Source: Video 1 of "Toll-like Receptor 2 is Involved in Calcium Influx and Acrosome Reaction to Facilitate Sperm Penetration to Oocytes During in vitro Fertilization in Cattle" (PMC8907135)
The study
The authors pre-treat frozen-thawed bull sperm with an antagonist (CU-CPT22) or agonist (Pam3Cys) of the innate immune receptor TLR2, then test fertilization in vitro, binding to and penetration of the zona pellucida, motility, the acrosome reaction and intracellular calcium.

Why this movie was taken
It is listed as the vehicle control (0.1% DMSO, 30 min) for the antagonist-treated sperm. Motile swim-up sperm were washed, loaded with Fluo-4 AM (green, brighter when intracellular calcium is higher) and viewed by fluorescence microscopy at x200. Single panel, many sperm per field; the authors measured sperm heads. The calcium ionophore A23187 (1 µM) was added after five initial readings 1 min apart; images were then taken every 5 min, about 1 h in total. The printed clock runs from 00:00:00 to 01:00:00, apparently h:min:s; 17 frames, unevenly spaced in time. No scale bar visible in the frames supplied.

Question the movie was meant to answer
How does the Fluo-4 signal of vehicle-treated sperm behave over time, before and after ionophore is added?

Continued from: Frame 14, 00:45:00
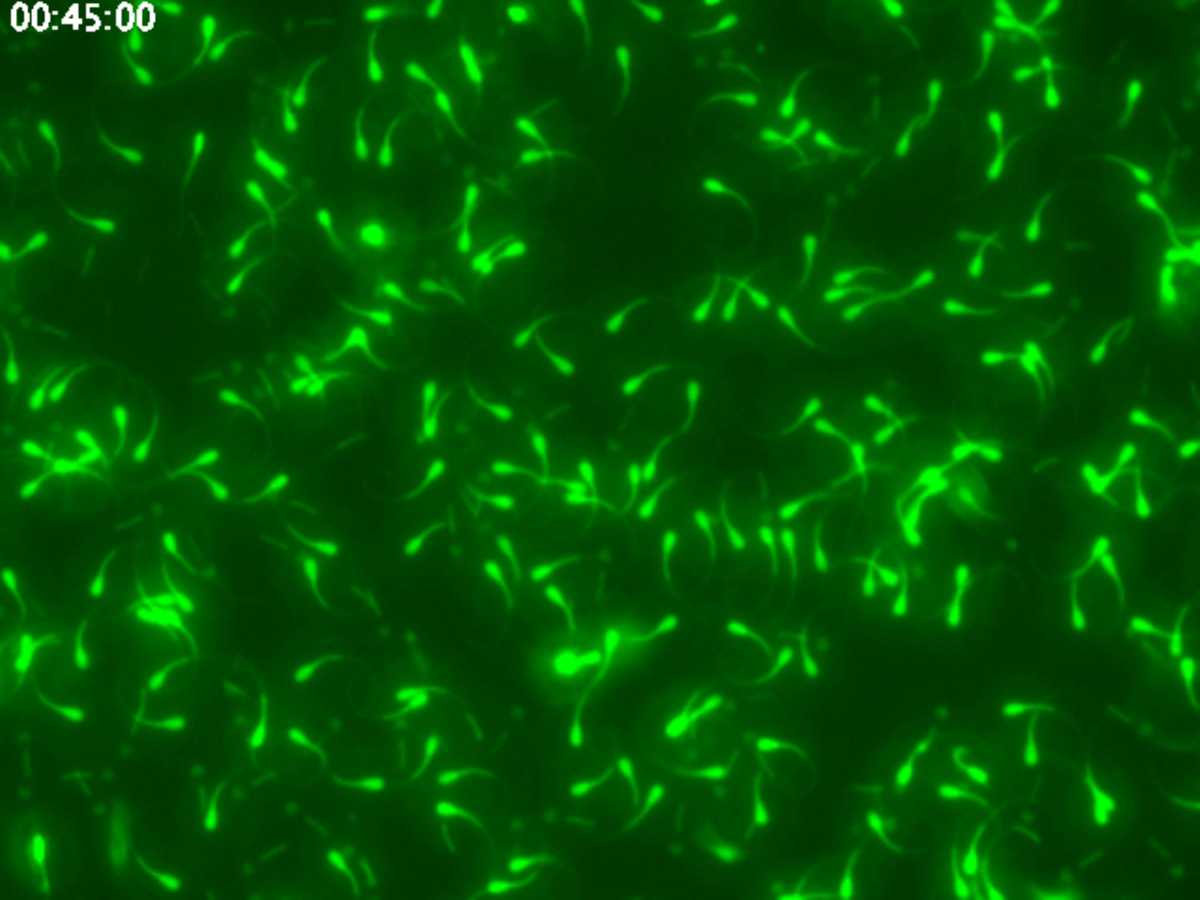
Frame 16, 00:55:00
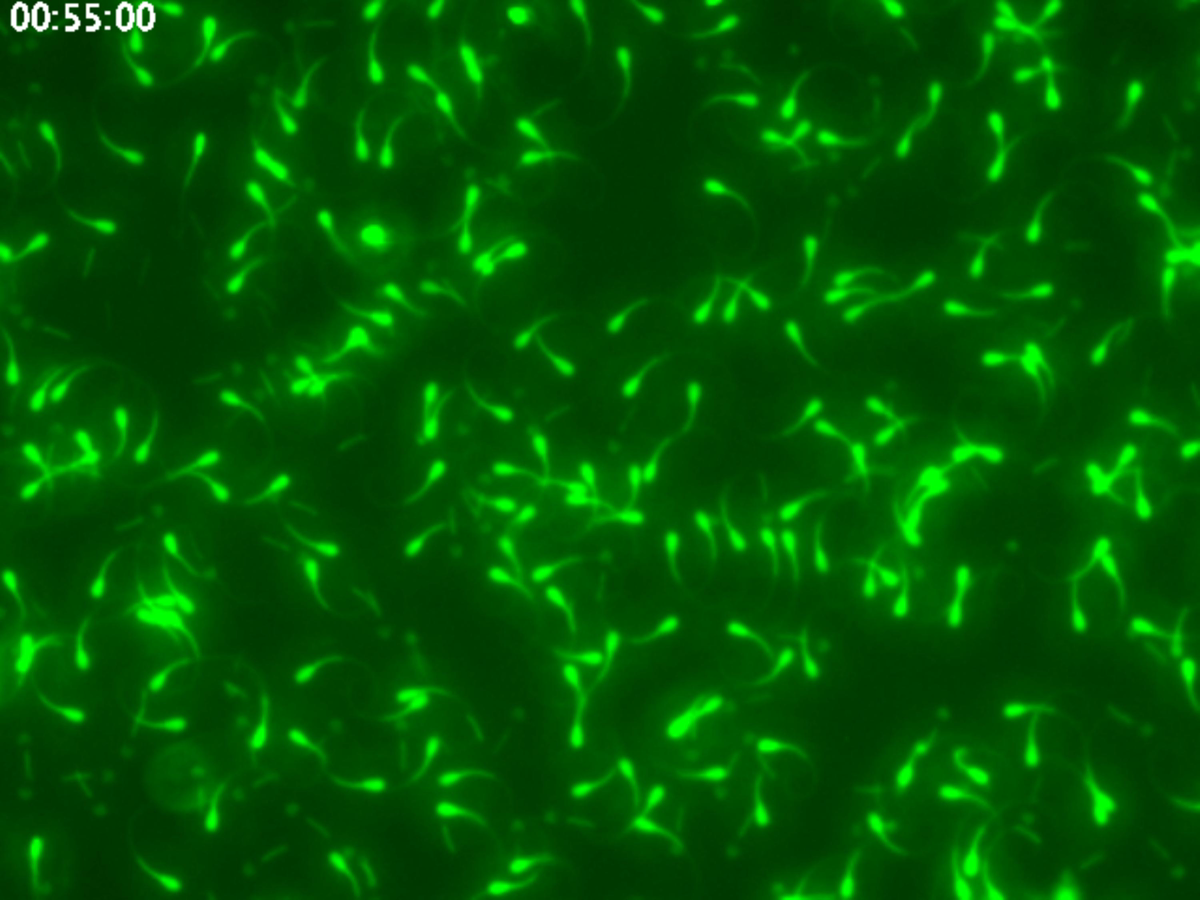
Most sperm remain calcium-loaded 50 minutes after A23187 was due to be added, and they show no recovery towards baseline. Their heads are about as bright as ten minutes ago, so the slow rise has levelled off; but about a third of settled heads now reach the top of the recorded range, so the apparent level may be partly a ceiling of the recording.

Dye loss is sparse over this interval. One member of the crossed pair toward the upper right goes on dimming, to less than half its 45-minute head signal, while its partner stays bright in the same spot. This takes several readings, so it looks like a slow leak or failing calcium load in one cell rather than sudden rupture. Earlier faint rods stay faint, which fits irreversible membrane failure.

The intensely bright body below the centre gives way by 50 minutes to two sperm of ordinary brightness, and they remain at 55. It was therefore probably a stack or clump that came apart or moved off, not one cell with exceptional calcium. The compact round body at upper left has stayed bright and may be another kind of cell.

Several settled sperm have shifted or pivoted while keeping their signal, and others have arrived, through weak beating, flow or settling.

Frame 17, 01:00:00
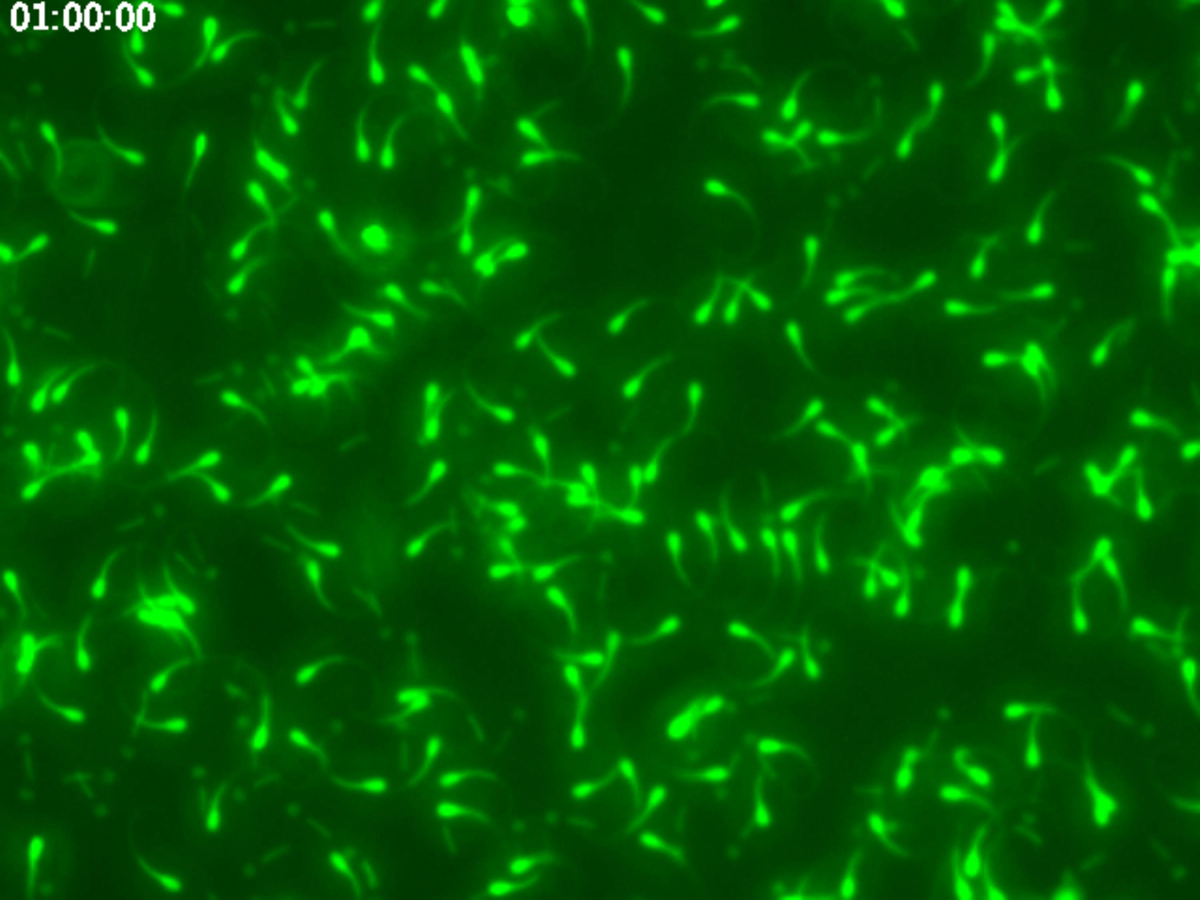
The sperm end the hour still calcium-loaded: nearly all settled heads and midpieces keep the Fluo-4 signal they had five minutes ago, with no return towards baseline. A23187 entry probably still matches or exceeds extrusion, although nearly half the heads now sit at the top of the recorded range, so further small rises would be hidden.

One more cell fails. Just above the bright clump at lower left, a sperm with a bright head and midpiece is reduced to a faint rod along the midpiece's former line, while its neighbours stay bright. This again fits abrupt membrane failure and dye escape from one cell, rather than calcium clearance or bleaching.

A few cells in crowded groups have turned or shifted without losing signal, through weak beating or flow. A defocused disc has gone near the lower left and another has appeared near the upper left, so some cells or bodies probably still drift above the layer.

Across the movie, this vehicle population shows a low baseline, a fivefold rise in the same heads within a minute of the scheduled ionophore addition, then a slow further rise to about twice that level by 45 minutes that levels off near the recording's ceiling. Scattered single-cell losses interrupt it. Faint headless rods and dots brighten by a similar proportion after 10 minutes, so part of the slow rise may come from imaging or background dye.

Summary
Bull sperm keep cytosolic calcium low by balancing a small leak, plus entry through channels such as CatSper, against pumps and exchangers. From 00:00 to 04:00 min these DMSO-treated cells hold a faint, stable Fluo-4 signal, with only a few persistently bright heads. By 05:00, after the scheduled A23187 addition, most settled heads, still in their earlier places, are about five times brighter above background, and their midpieces light up. The ionophore carries calcium across membranes, bypassing the sperm's own channels and probably overwhelming extrusion. Faint rods with dim heads barely respond and are probably leaky cells. The signal does not recover: the same heads climb slowly to about twice their 05:00 level by 45:00, then level off near the top of the recorded range. Part of this slow climb may be optical. Many settled sperm keep the same midpiece curve from 05:00–15:00 onward, so their tails have largely stopped, probably through calcium overload. More sperm join the settled layer by 25:00. From 10:00 onward, scattered cells lose their head signal, most within one five-minute gap and a few over 15–20 min, leaving a faint midpiece rod while neighbours stay bright. This probably reflects membrane failure and dye escape rather than calcium recovery.

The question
Vehicle-treated sperm show a low, flat Fluo-4 baseline, a rise in most cells by the first reading after scheduled ionophore addition, then a high signal that creeps upward and never returns to baseline, interrupted by scattered single-cell losses. The movie answers this clearly for the overall pattern: compare 00:00 and 04:00 with 05:00, then 25:00, 45:00 and 60:00. The field shifts only slightly at 05:00, so the same heads can be followed across the rise. It answers only partly for size and kinetics: the addition itself is not visible, the rise falls between one-minute readings, and nearly half the heads are clipped by the end. The faint non-responding rods and dots also brighten after 10:00, so the slow climb is not purely calcium. The paper's other three movies show the same jump and slow climb, about three- to fivefold at 05:00, but without their treatments identified here they say nothing firm about TLR2's effect.

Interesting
First, individual sperm lose their head signal beside bright partners, some abruptly and some gradually. One of two heads that were already bright at baseline is among the first. Calcium overload may damage membranes at a cell-specific threshold, perhaps lowered by freeze-thaw injury. I am confident of the losses, moderately of the cause. Propidium iodide with a calcium-insensitive dye would separate rupture from calcium clearance; a PNA lectin stain would show whether acrosomal exocytosis accompanies it.

Second, the faint rods that outshine dim heads at baseline mostly stay faint when other cells brighten fivefold, and they look like the rods left by cells that fail later. They are therefore probably membrane-damaged sperm with residual dye around the mitochondria, rather than cells with high midpiece calcium. Propidium iodide with a mitochondrial marker would test this.

Third, sperm apparently stop with curved midpieces and accumulate in the layer. Calcium may stall the axoneme, or ATP may run out; in human sperm, 1–10 µM ionomycin lowers ATP and motility [PMC12937956]. I am moderately sure of the arrest, though sparse frames cannot exclude weak beating. Fast imaging, ATP measurement and ionophore washout would test cause and reversibility: washout restores motility in mouse sperm [PMC5024339], and in boar sperm only when calcium is chelated [PMC13627754].

